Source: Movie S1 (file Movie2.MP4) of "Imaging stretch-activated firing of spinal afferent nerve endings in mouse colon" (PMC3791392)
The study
The authors developed an isolated mouse colon preparation, kept connected to dorsal root ganglia (L6-S2), to image the endings of spinal sensory (afferent) neurons within the gut wall and study how they respond to circumferential stretch.

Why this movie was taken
It shows a recording from a single myenteric ganglion of distal colon (C57BL/6 mouse, mucosa removed) pinned under maintained circumferential stretch. The tissue is loaded with Fluo-4-AM, a calcium dye (grey, brighter when calcium rises) that is not specific to one cell type. Hexamethonium (400 µM) and nifedipine (1 µM) are present to block enteric synaptic transmission and muscle contraction. Single panel, widefield fluorescence, 40x water-immersion lens, 40 frames per second, played in real time. No clock or scale bar is given. Arrows and text were added by the authors; the last frame is nearly black with faint text.

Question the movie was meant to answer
Does calcium change in spinal afferent axons and their varicosities (swellings along the axon) under maintained stretch, and if so, where and with what timing?

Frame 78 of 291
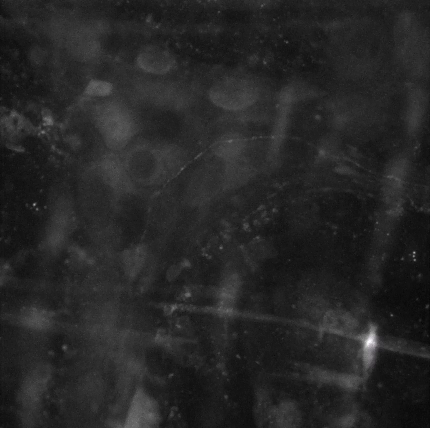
This is a myenteric ganglion, a cluster of enteric neurons and glia between the two muscle layers of the distal colon, and spinal afferents pass through it on their way from cell bodies in the L6-S2 dorsal root ganglia. In other work, gut distension opens mechanosensitive channels in such endings. The resulting action potentials admit calcium through voltage-gated channels and travel to the spinal cord, contributing to visceral sensation and pain. Here maintained stretch supplies the stimulus, while hexamethonium blocks nicotinic enteric transmission and nifedipine blocks L-type channels in muscle. Calcium rises in an axon are therefore less likely to be secondary to synaptic drive or contraction, and their timing along its varicosities can test whether firing invades the whole ending.

One axon is already clearing calcium. Its beaded path follows the ganglion's lower edge, and about five frames ago (0.13 s at the recording rate), while the picture was still fading in, its varicosities jumped to nearly 20% above the surrounding tissue; about half of that excess is now gone. A uniform fade cannot change this contrast, so the axon probably fired. Higher up, another fine beaded axon arches across rounded, pale profiles, one with a dark centre, that are probably enteric neuron bodies. Its beads could hold more dye or volume rather than more calcium, and its shape does not prove a spinal origin. The brightest cell, a spindle beside a long strand below the ganglion, is probably muscle or an interstitial cell.

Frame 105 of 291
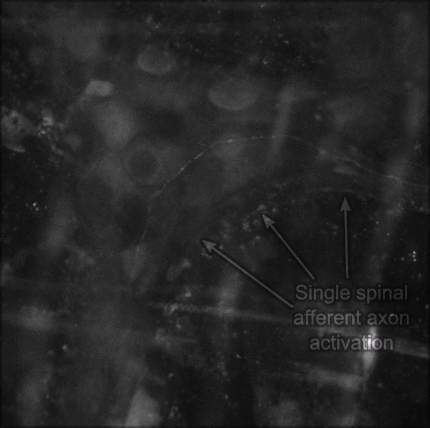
The spinal afferent the authors single out fires in this interval. It is the fainter axon that curves along the lower edge of the ganglion past a cluster of small bright granules. Its earlier calcium rise decays almost to background by about frame 92, then at frame 97 its varicosities brighten together, most within a single frame (25 ms at the recording rate). By the current frame more than half of that rise has cleared. The label "single spinal afferent axon activation" fades in at the same moment, but the brightening follows a beaded path well beyond the lettering, and the arched axon does not share it. Near-simultaneous rise of many varicosities favours a propagating action potential over slow calcium diffusion.

Most enteric cell bodies hold steady, so no ganglion-wide excitation drives the axon. One rounded profile near the ganglion's far end, probably an enteric neuron or glial cell, does brighten by about a tenth. Its rise starts with the axon's but builds over several frames and decays much more slowly; a single coincidence cannot show that one caused the other. Under maintained stretch the axon thus carries brief calcium transients and no sustained load.

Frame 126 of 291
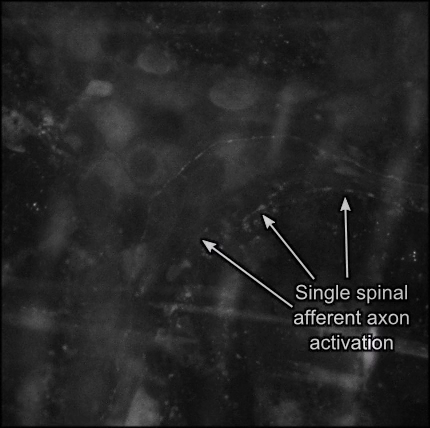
The afferent axon fires again. Calcium from its earlier activation clears to near background by about frame 120, and at frame 126 its varicosities brighten together, most of them within one frame, roughly 0.7 s after the previous rise. The label was already nearly fully visible while the axon was dim, so its fade-in does not explain the change. The active path is more than one line along the ganglion's lower edge: beads also light at the leftmost arrow, on separate branches toward the ganglion's far end, and on a continuation that leaves the near end and forks in the tissue below. One axon therefore appears to supply a branching ending that extends past the ganglion. Tracing from lumbosacral dorsal root ganglia shows such branched intraganglionic varicose endings, often with axons that leave the ganglion (PMC4226564).

Calcium could not diffuse along this length within a frame. A propagating action potential probably opened voltage-gated channels at each varicosity, perhaps N-type since nifedipine blocks L-type. A spike would cross the field too fast to reveal its direction or starting site. The arched axon and most enteric cell bodies show no matching rise, and the pale profile that brightened earlier is fading, arguing against movement, refocusing or general ganglionic excitation.

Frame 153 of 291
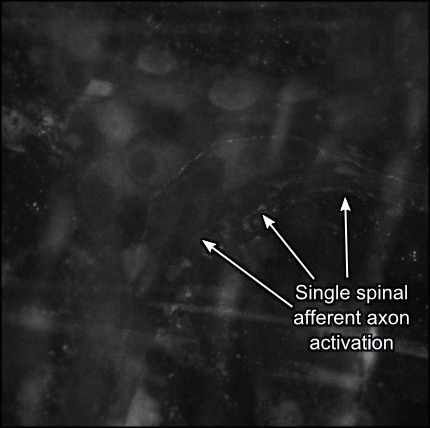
The afferent axon clears its calcium and then fires once more. Its varicosities stay near their peak for about six frames after onset (0.15 s at the recording rate), longer than after its earlier rise, which suggests a short burst of spikes. They then fade to about a quarter of that rise by frame 145. At frame 147 the same beads brighten together again to almost the earlier height, about half a second after the previous onset, and roughly a third of this new signal has gone by the current frame. Each fast rise and slower fall fits a spike or short burst followed by calcium buffering and removal, probably by plasma-membrane pumps, Na⁺/Ca²⁺ exchange and mitochondria. Fluo-4 itself binds calcium, so it may prolong the decay.

The stretch is maintained but the signal is not, so this axon responds in discrete, repeated episodes. The granules beside it remain visible as it dims, so much of their brightness is probably static dye or autofluorescence. The arched axon and most enteric cell bodies do not follow it, which argues against bleaching or general defocus. A blurred cell below the ganglion, probably muscle or interstitial, begins a much slower rise around the second activation, so not every cell in the field is quiet.

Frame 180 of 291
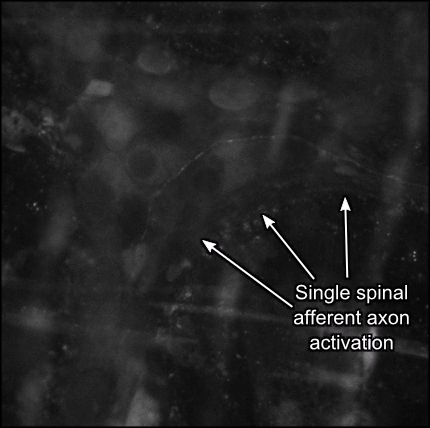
The afferent axon returns toward rest. The signal from its last activation sinks along the ganglion's lower edge to roughly a tenth of its peak, with no new rise for about 0.8 s after that onset, if the file keeps the recording rate. This pause is longer than the gaps of 0.5-0.7 s between its earlier episodes. Under the same maintained stretch, the axon is probably silent or firing too sparsely for Fluo-4 to register.

A few bright points at the upper edge of the granule cluster fade with the axon, so those are probably varicosities, while the rest of the cluster persists.

At frames 177-178 a different, unlabelled beaded fibre brightens faintly, by about a tenth, beyond the upper cell bodies toward the ganglion's far end. The first axon shows no matching rise, so this is probably separate activity in a third fibre of unknown origin. One dark oval cell body beneath the arched axon keeps dimming faster than the tissue around it, as it has since the start. The arched axon's beads keep their contrast and the field does not move, so this is probably falling calcium or dye loss in that cell and not a change of focus.

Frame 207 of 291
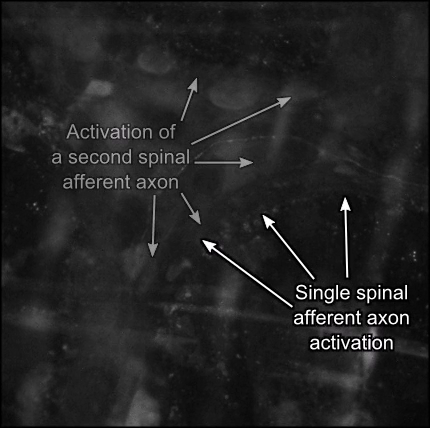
The first afferent axon stays at rest, extending its silence to about 1.5 s since its last onset, while the faint third fibre activates a second time. At about frame 191, roughly 0.3 s after its previous rise, its beads brighten again beyond the upper cell bodies and then fade slowly. Firing in one fibre while the other is dark argues against a ganglion-wide trigger, such as a contraction that would stretch both together.

The new label announces a second spinal afferent. One upper arrow lands beside the third fibre, but nothing brightens at the other four arrow tips, so this fibre cannot yet be taken as the axon the authors mean. The arrows spread from the upper cell bodies to the ganglion's lower edge, which suggests an axon that branches widely among the enteric neurons, invisible at resting calcium.

The arched axon's beads keep their brightness where the lettering leaves them visible, and it shows no transient.

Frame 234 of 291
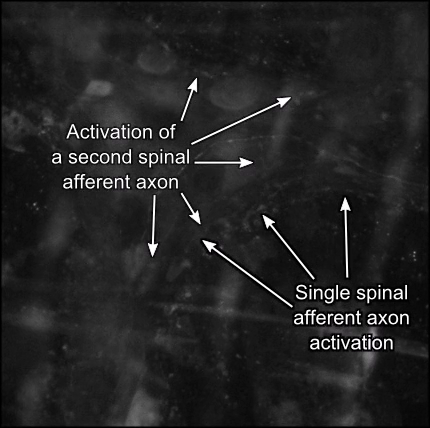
The first afferent axon fires again, and a second afferent then activates across the ganglion. The first axon's beads rise at about frame 218, 1.8 s after their previous onset, climb further by frame 221 and stay high until about frame 226. This is their longest plateau so far and suggests a burst of several spikes.

At frame 227 the second axon's varicosities light up almost all within one frame, and by the current frame they have lost about a third of that rise. They appear at all five new arrows: above and beside the upper cell bodies, in the middle of the ganglion, along its lower edge close to the first axon, and at its near end. Further strands glow at the far end and in the tissue below. So wide a pattern rising together fits one spike invading a large branching ending. Spinal afferents traced from lumbosacral dorsal root ganglia can split into several endings within one myenteric ganglion (PMC4226564).

These varicosities stayed dark through the first axon's earlier episodes and the first nine frames of this one (about 0.2 s at the recording rate), far too long for a spike to cross this field. That supports two axons. The arched axon and enteric cell bodies show no matching rise, and the third fibre does not join, which argues against a ganglion-wide trigger.

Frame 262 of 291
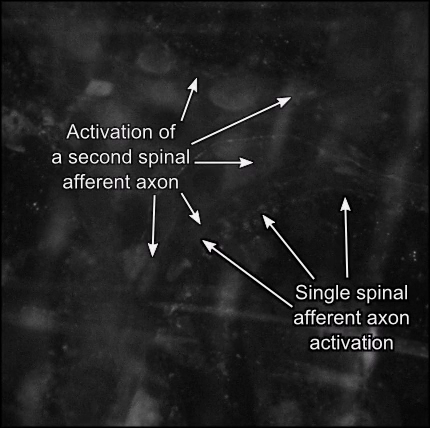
Both afferent axons are clearing calcium, but the recording stops before they reach rest. By about frame 243 the first axon still holds roughly a quarter of its last rise and the second somewhat over a third. Each lost half its signal in about eight or nine frames (0.2 s at the recording rate), and the first axon's earlier episodes decayed at a similar pace. Both endings therefore probably use similar buffering and extrusion, and the remaining signal is an unfinished recovery, not a lasting load.

From about frame 245 the axons, cells and background all stop changing at once, because the movie holds its last picture. The faint beads still visible at the upper arrows and along the lower edge are therefore calcium caught mid-decay, and the stillness says nothing about silence. Only about a quarter of a second of this interval is live; in it neither axon fires again, and the arched axon shows no transient.

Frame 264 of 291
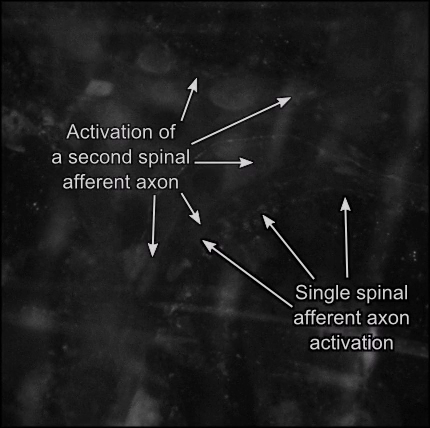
The afferents are not being recorded here: the last picture, with both axons still partly loaded with calcium, is held and simply fades out. Tissue and lettering darken together, so neither recovery nor silence can be read from it.

The live record ended with the axons still clearing. Under maintained stretch it shows five activations of the first afferent, counting one during the opening fade, at intervals of about 0.5-0.7 s and then 1.8 s. The second afferent activates once, just after the first axon's last episode begins, and a faint third fibre twice. In the two labelled axons the varicosities rise nearly together and lose half their signal in about 0.2 s, probably because propagated spikes or short bursts admit calcium throughout the ending. The record is too short to establish a firing rate or adaptation, and it does not show where the spikes begin.

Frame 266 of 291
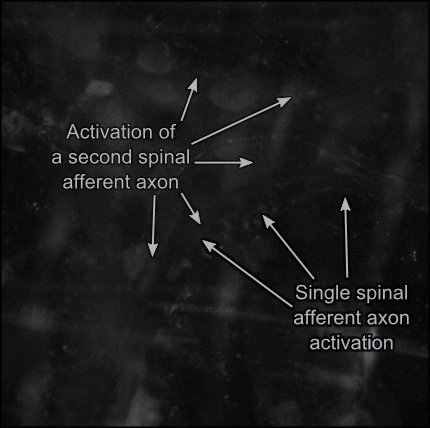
The ganglion shows no new activity because the held last picture is only fading. The cells, both activated axons and the authors' lettering darken by about the same proportion.

The beads of the first axon and the varicosities beside the upper cell bodies remain slightly brighter than their surroundings, as they were when recording stopped. That is calcium caught partway through clearing, not resting signal, and this interval adds nothing about how often stretch makes the endings fire.

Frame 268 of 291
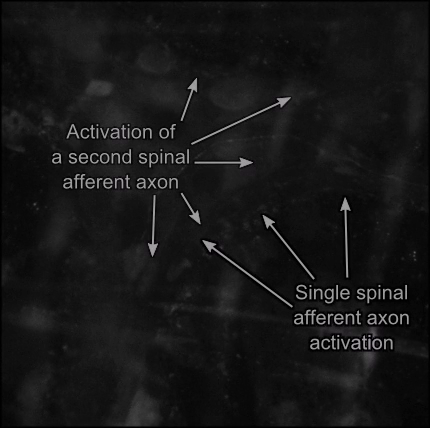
The ganglion is still shown as the same held picture, fading. The enteric cell bodies, muscle-layer cells, the arched axon and both activated axons keep their brightness relative to one another because nothing new is being recorded.

The activated axons had not finished clearing calcium when the picture was frozen, so their growing faintness here is not recovery. This interval neither strengthens nor weakens the case for intermittent firing under maintained stretch.

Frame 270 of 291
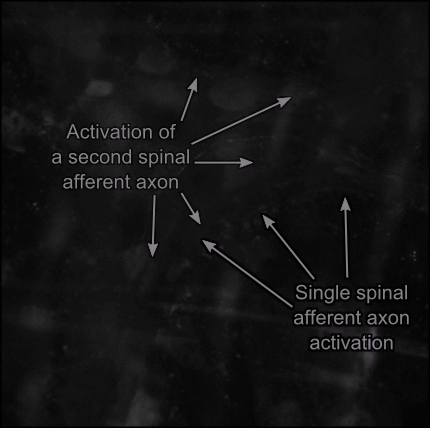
The ganglion shows no calcium change because this is still the held picture, now at about half its brightness. The arched axon's resting beads and the half-cleared varicosities of the two activated axons dim in step with the lettering.

No firing could appear here, so the absence of a new transient is not silence and says nothing about the response to maintained stretch.

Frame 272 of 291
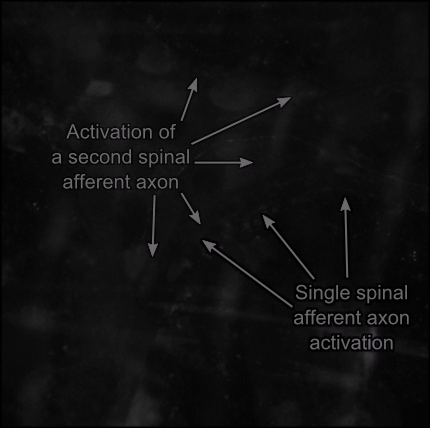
The ganglion's state is unchanged from the moment recording stopped: the same held picture continues to fade, with tissue and lettering darkening together.

Even a strong activation would leave no mark, since these frames carry no new recording. The afferents' response to maintained stretch must be judged from the earlier, live part of the movie.

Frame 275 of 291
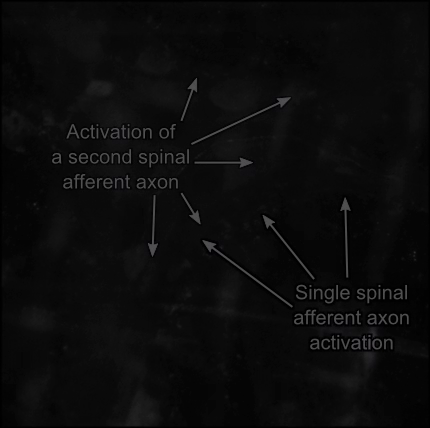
The ganglion shows nothing new as the held picture fades to about a third of its brightness. A short run of the arched axon's beads can still just be made out, consistent with resting dye, while the fainter varicosities of the two activated axons are being lost.

That loss is the fade and not completed calcium removal, so it is no evidence that the endings have stopped responding to maintained stretch.

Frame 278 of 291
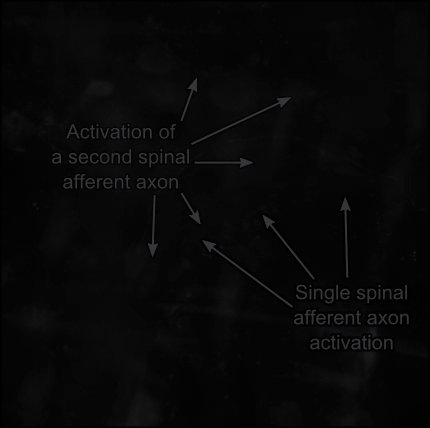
The ganglion is nearly lost as the held picture fades to about a fifth of its brightness, with only a trace of the arched axon and the larger cells left.

Nothing about firing or recovery can be read here. The evidence for intermittent activation under maintained stretch remains the live recording: repeated transients in the first afferent, one widespread transient in the second and two faint ones in a third fibre.

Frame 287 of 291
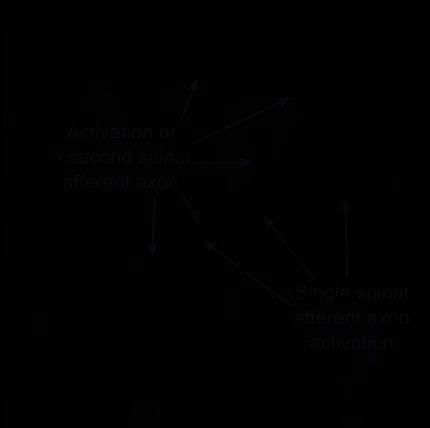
The ganglion can no longer be read: the fade removes the last of the held picture, and neither the spinal afferents nor the enteric cell bodies can be called active or silent. Little remains beyond the authors' lettering.

The afferents' physiology therefore has to be judged from the live recording, where the first axon activated five times, counting one during the opening fade, and the second once across its whole branching ending. Those brief, near-simultaneous rises, with no enteric cell body following them consistently, fit spikes invading the endings, probably driven by the maintained stretch. Without an unstretched comparison in this movie, spontaneous firing cannot be excluded.

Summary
Spinal afferents with cell bodies in the L6-S2 ganglia run through this myenteric ganglion among enteric neurons. In other work, stretch opens mechanosensitive channels in such endings, and the resulting spikes admit calcium at each varicosity and travel to the spinal cord. Here, under maintained stretch, the first afferent fires repeatedly: its varicosities brighten together at about frames 73 (during the opening fade), 97, 126, 147 and 218, at intervals of about 0.6, 0.7, 0.5 and 1.8 s at 40 frames per second. The rises at 126 and 218 hold a plateau, suggesting short bursts. Its active path runs along the ganglion's lower edge, branches at the far end and continues beyond the near end. A faint, unlabelled third fibre brightens at about frames 178 and 191. At frame 227 the second afferent lights up across the whole ganglion and beyond. Signals halve in about 0.2 s, probably through buffering and extrusion. Most enteric cell bodies stay steady; one rounded profile brightens once, slowly, from frame 96. From about frame 245 the movie holds its last picture, with both axons still partly loaded, and then fades from frame 262.

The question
Yes, calcium changes in the afferents. The first axon's varicosities rise nearly together, mostly within a frame or two, five times in under 4 s, and the second axon's do so once, almost all in a single frame and at all five of the authors' arrows. This fits propagated spikes or short bursts invading widely branched endings, but shows neither their origin nor their direction. The different timing of the two axons supports independent firing, though one second-axon event cannot prove it. No unstretched period is included, so stretch dependence is not shown; spinal identity rests on the authors' labels, and the record is too short to establish a rate or adaptation.

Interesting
1. The second axon fires nine frames (about 0.2 s) after the first axon's last episode begins, just as its plateau ends, yet stays dark through the four earlier ones. Chance is the simplest reading; a shared mechanical fluctuation or a local signal between endings that run close together is possible. I am confident of the order, but not of any link. Longer recordings with cross-correlation, and tests with CGRP or purinergic blockers, would help.

2. The arched axon keeps visible beads but never shows a clear transient, although it crosses the same stretched ganglion. It could be a higher-threshold afferent, another afferent class or an enteric axon. Its silence is fairly certain over these few seconds; its identity is a guess. Graded stretch, followed by anterograde tracing from the dorsal root ganglia and CGRP staining, could decide.

3. Varicosities fill with calcium despite nifedipine, so a route other than L-type channels probably dominates. In neonatal mouse sciatic axons, blocking N-type channels cut spike-evoked calcium by about 40% and blocking L-type by about 15% (PMC4889576). The inference is moderately likely, since block in these axons was not checked. ω-conotoxin, other channel blockers and tetrodotoxin could separate N-type entry, other routes and spike dependence.

